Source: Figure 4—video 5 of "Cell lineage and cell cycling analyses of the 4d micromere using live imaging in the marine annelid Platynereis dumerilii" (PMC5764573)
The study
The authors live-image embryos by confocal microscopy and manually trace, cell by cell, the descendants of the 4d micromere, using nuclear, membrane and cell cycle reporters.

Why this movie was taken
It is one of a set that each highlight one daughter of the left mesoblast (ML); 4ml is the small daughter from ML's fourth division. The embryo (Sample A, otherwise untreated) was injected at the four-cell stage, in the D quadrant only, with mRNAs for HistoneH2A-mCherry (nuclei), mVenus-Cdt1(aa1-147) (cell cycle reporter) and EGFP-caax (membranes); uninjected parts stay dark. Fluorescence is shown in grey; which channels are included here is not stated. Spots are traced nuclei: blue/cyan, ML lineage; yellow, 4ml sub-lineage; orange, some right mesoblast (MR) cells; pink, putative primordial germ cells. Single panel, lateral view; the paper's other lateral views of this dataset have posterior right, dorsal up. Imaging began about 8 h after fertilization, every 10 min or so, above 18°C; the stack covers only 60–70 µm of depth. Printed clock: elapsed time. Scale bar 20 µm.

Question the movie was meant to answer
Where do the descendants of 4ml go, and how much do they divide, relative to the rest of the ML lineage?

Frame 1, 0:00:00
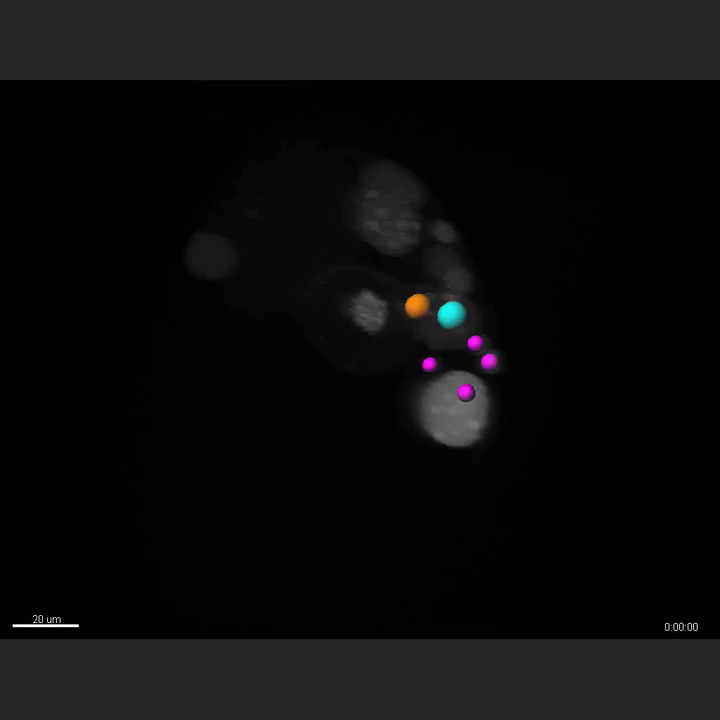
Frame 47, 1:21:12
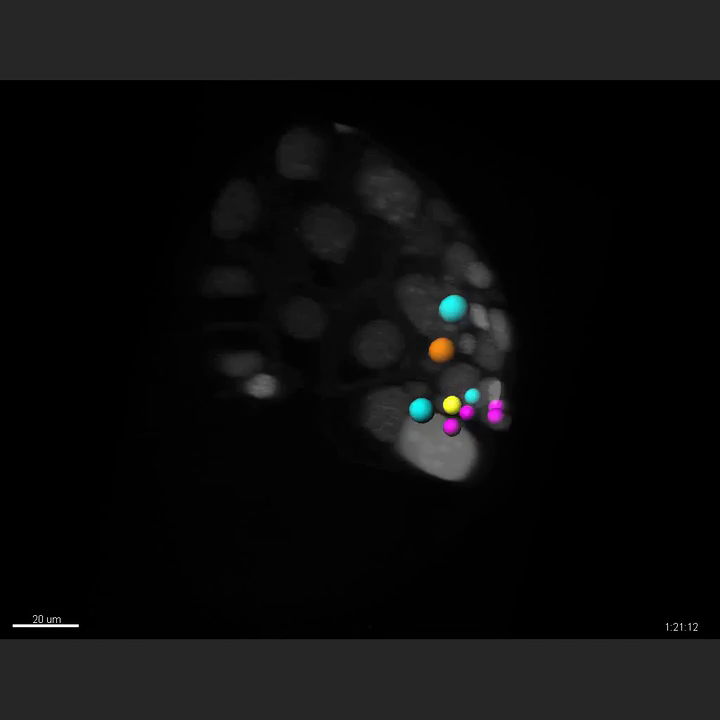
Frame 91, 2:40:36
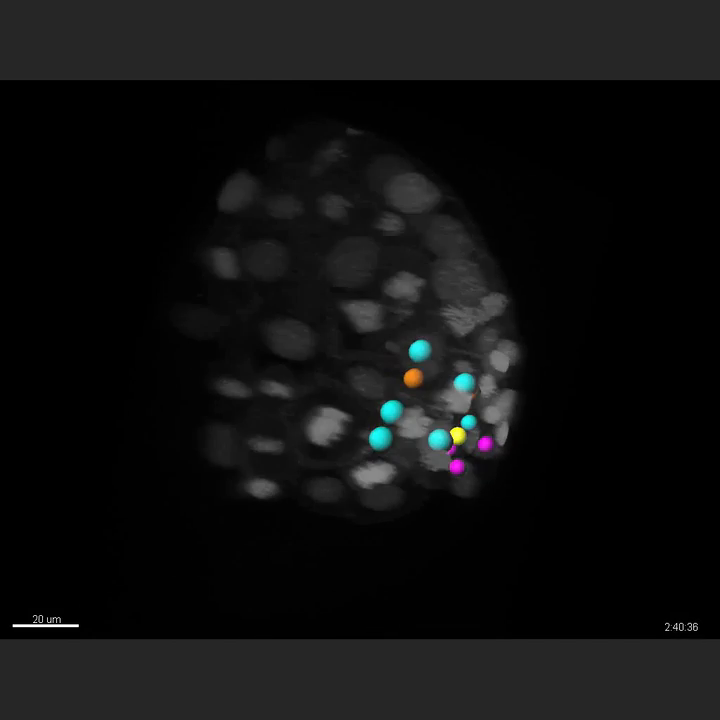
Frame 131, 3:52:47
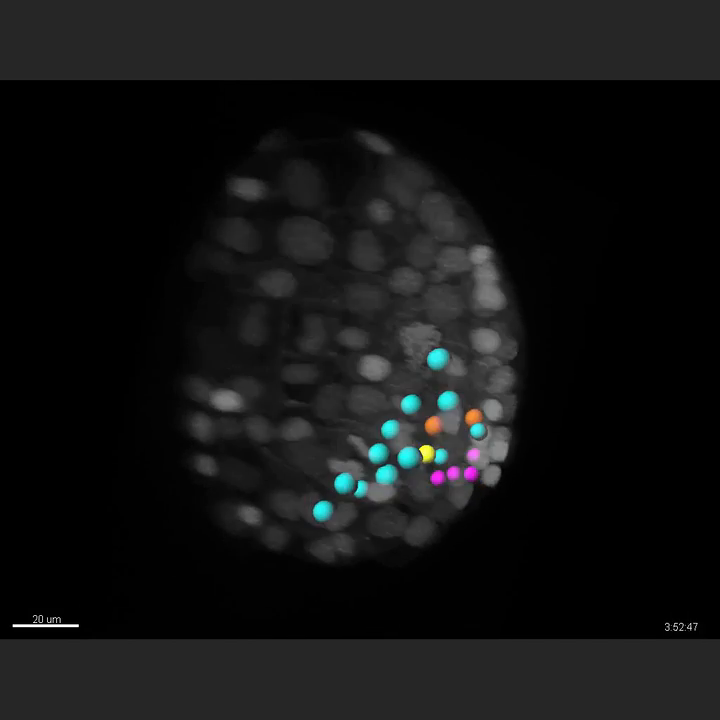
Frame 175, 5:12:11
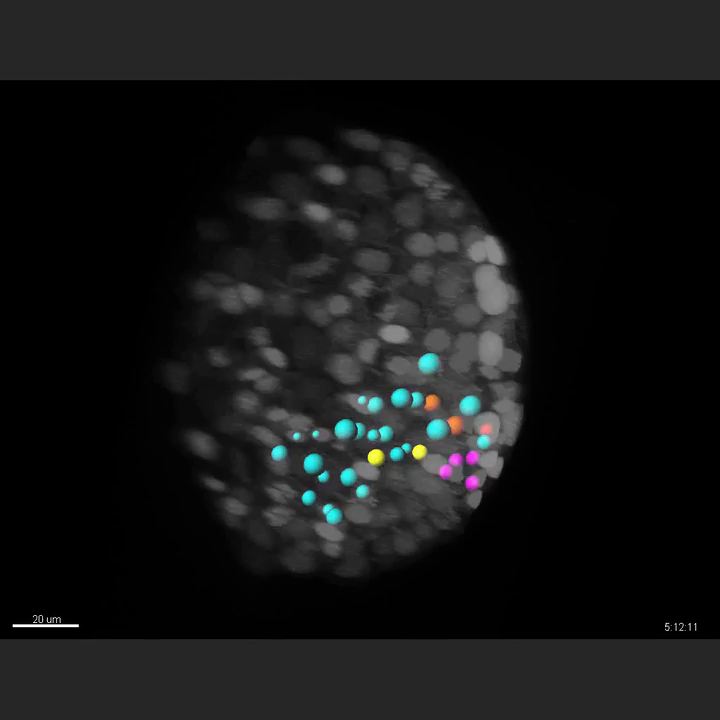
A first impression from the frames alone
Size inversion at the end of the ML series: the named stem cell becomes the small product and the large, fast-cycling one is its daughter. Seen: up to 6ml the continuing ML spot is clearly larger. At 2:11:44-2:26:10 the products are similar, with 7ml if anything larger. At 3:02:16-3:13:05 the continuing cell, 8ML, is the small one and stays at the rear, while 7ml divides in the same interval and its family supplies much of the posterodorsal band. Inference: large size and rapid division separate from the posterior position. The embryo may be setting aside a small posterior reserve cell next to the germ cells, perhaps a founder of the later mesodermal growth zone.

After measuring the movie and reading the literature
Worm's mesoderm stem cell ends as small daughter
In one traced worm embryo, the mother cell of the left mesoderm is the larger product of its earlier divisions but the small, slow-dividing product of its eighth, lying beside the germ cells, which is just what the source paper already reports.

The left mesoblast ML buds off a series of daughters named for their division. The first reader noticed that the continuing cell, larger than its daughters early on, ends as the small one, at the rear beside the germ cells, and suggested that it founds the later growth zone.

In this one embryo the observation holds. 6ML carries a clearly larger spot than its sister. The 7th division is nearly equal, with 7ml's spot 2-9% larger at 4 of 4 time points. After the 8th, near 3:13, 8ML measures 15.8-16.5 px and its sister 20.6-22.0 px, smaller at 3 of 3 time points. These are repeat readings of a single division, with hand-sized spots; the membrane panels of Figure 6S-U show the same inequality in cell outlines. I could not test size in a second embryo: the other movies measured re-render this one, and Sample B's projection could not be traced.

One correction is needed. The sister of 8ML is 8ml, not 7ml, which comes from the division before. 7ml divides as 8ML and 8ml appear. 7ml and 8ml then proliferate, to roughly 31 and 25 spots near the end, against about 5 for 8ML. 8ML first shows two spots at about 6:43, three and a half hours after birth, matching the paper's own plot, where its first cycle spans about 20 time points against 4 for 8ml. Its progeny stay with the germ cells.

The source paper says all of this. It writes that, 'surprisingly', 'the size difference was inverted', with 8ML 'now very small'. It names 8ML and 8MR as the origin of the mesodermal posterior growth zone, with similar lineage trees on both sides in three embryos and slow cycling in all five graphs. Earlier work showed that cells of this zone express vasa, nanos and piwi and are distinct from the germ cells.

Seen: size, timing, position and few descendants, in one embryo. Reported by the authors but not measured by me: the right side and two further embryos. Inferred: the juvenile growth-zone fate, which the authors did not follow; their text also differs on whether the cluster lies just anterior or just posterior to the germ cells. Untested: whether the reversed division causes the slow cycle. The finding is real and well supported, but nothing in it is new beyond the paper.

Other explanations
1. Spot sizes are arbitrary. For: hand-set. Against: membrane panels of the same division show the same difference. 5%.

2. Naming only: 8ml could be called the teloblast and 8ML the blast cell, so nothing reverses. For: 8ml is large and fast-cycling like earlier ML. Against: 8ml makes a segment block like 5ml-7ml, and 8ML stays by the pPGCs. The facts are unchanged either way. About 10%.

3. Tracking swap with another small neighbour. Against: the division is shown with membranes in Figure 6R-U, and the authors' trees for Samples B and C match. 2%.

4. The reversal occurs at the 7th division. For: 7ml spot is 2-9% larger at 4 of 4 time points. Against: the difference is small, spots are hand-set, and the membrane panels and text say roughly equal. A slight difference is possible; a marked reversal there about 5%.

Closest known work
PMC5764573 (source paper, opened): the same observation and interpretation in the same embryo. It differs only by pairing 8ML correctly with 8ml and by adding MR and two more embryos. Nothing is left as new.

PMC3348064 (Rebscher 2012, opened): pPGCs and MPGZ cells are separate populations, both expressing vasa, nanos and piwi; MPGZ cells take up EdU only from 14 hpf. The passages read do not trace 8ML or describe a size reversal.

Fischer and Arendt 2013: not found by search, not opened. The source paper says it scored size asymmetry conclusively only to the seventh division.

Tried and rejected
- Sample B projection: crowded and unannotated, 8ML not identifiable, so no independent size test.
- My first reading of the 7th division as exactly equal was too strong: 7ml's spot is larger at 4 of 4 time points, by 2-9%.
- Yellow and cyan masks give different diameters for one spot, so 8ML and 8ml were compared again in the source movie with both cyan. At frames 115 and 131 the shapes are slightly notched by overlap (solidity 0.88-0.92); frame 125 is clean (0.94-0.96).
- Yellow-spot counter: detects visible 7ml, 8ml and 8ML divisions but miscounts with overlap (3 instead of 1 for 8ml at frame 112; 8ML 3-5 late), so counts are approximate.
- 8ML spots at frames 221-226 measure 9.0 and 17.2 px, although the paper says 8ML's later divisions are essentially equal; probably partial occlusion, not resolved.

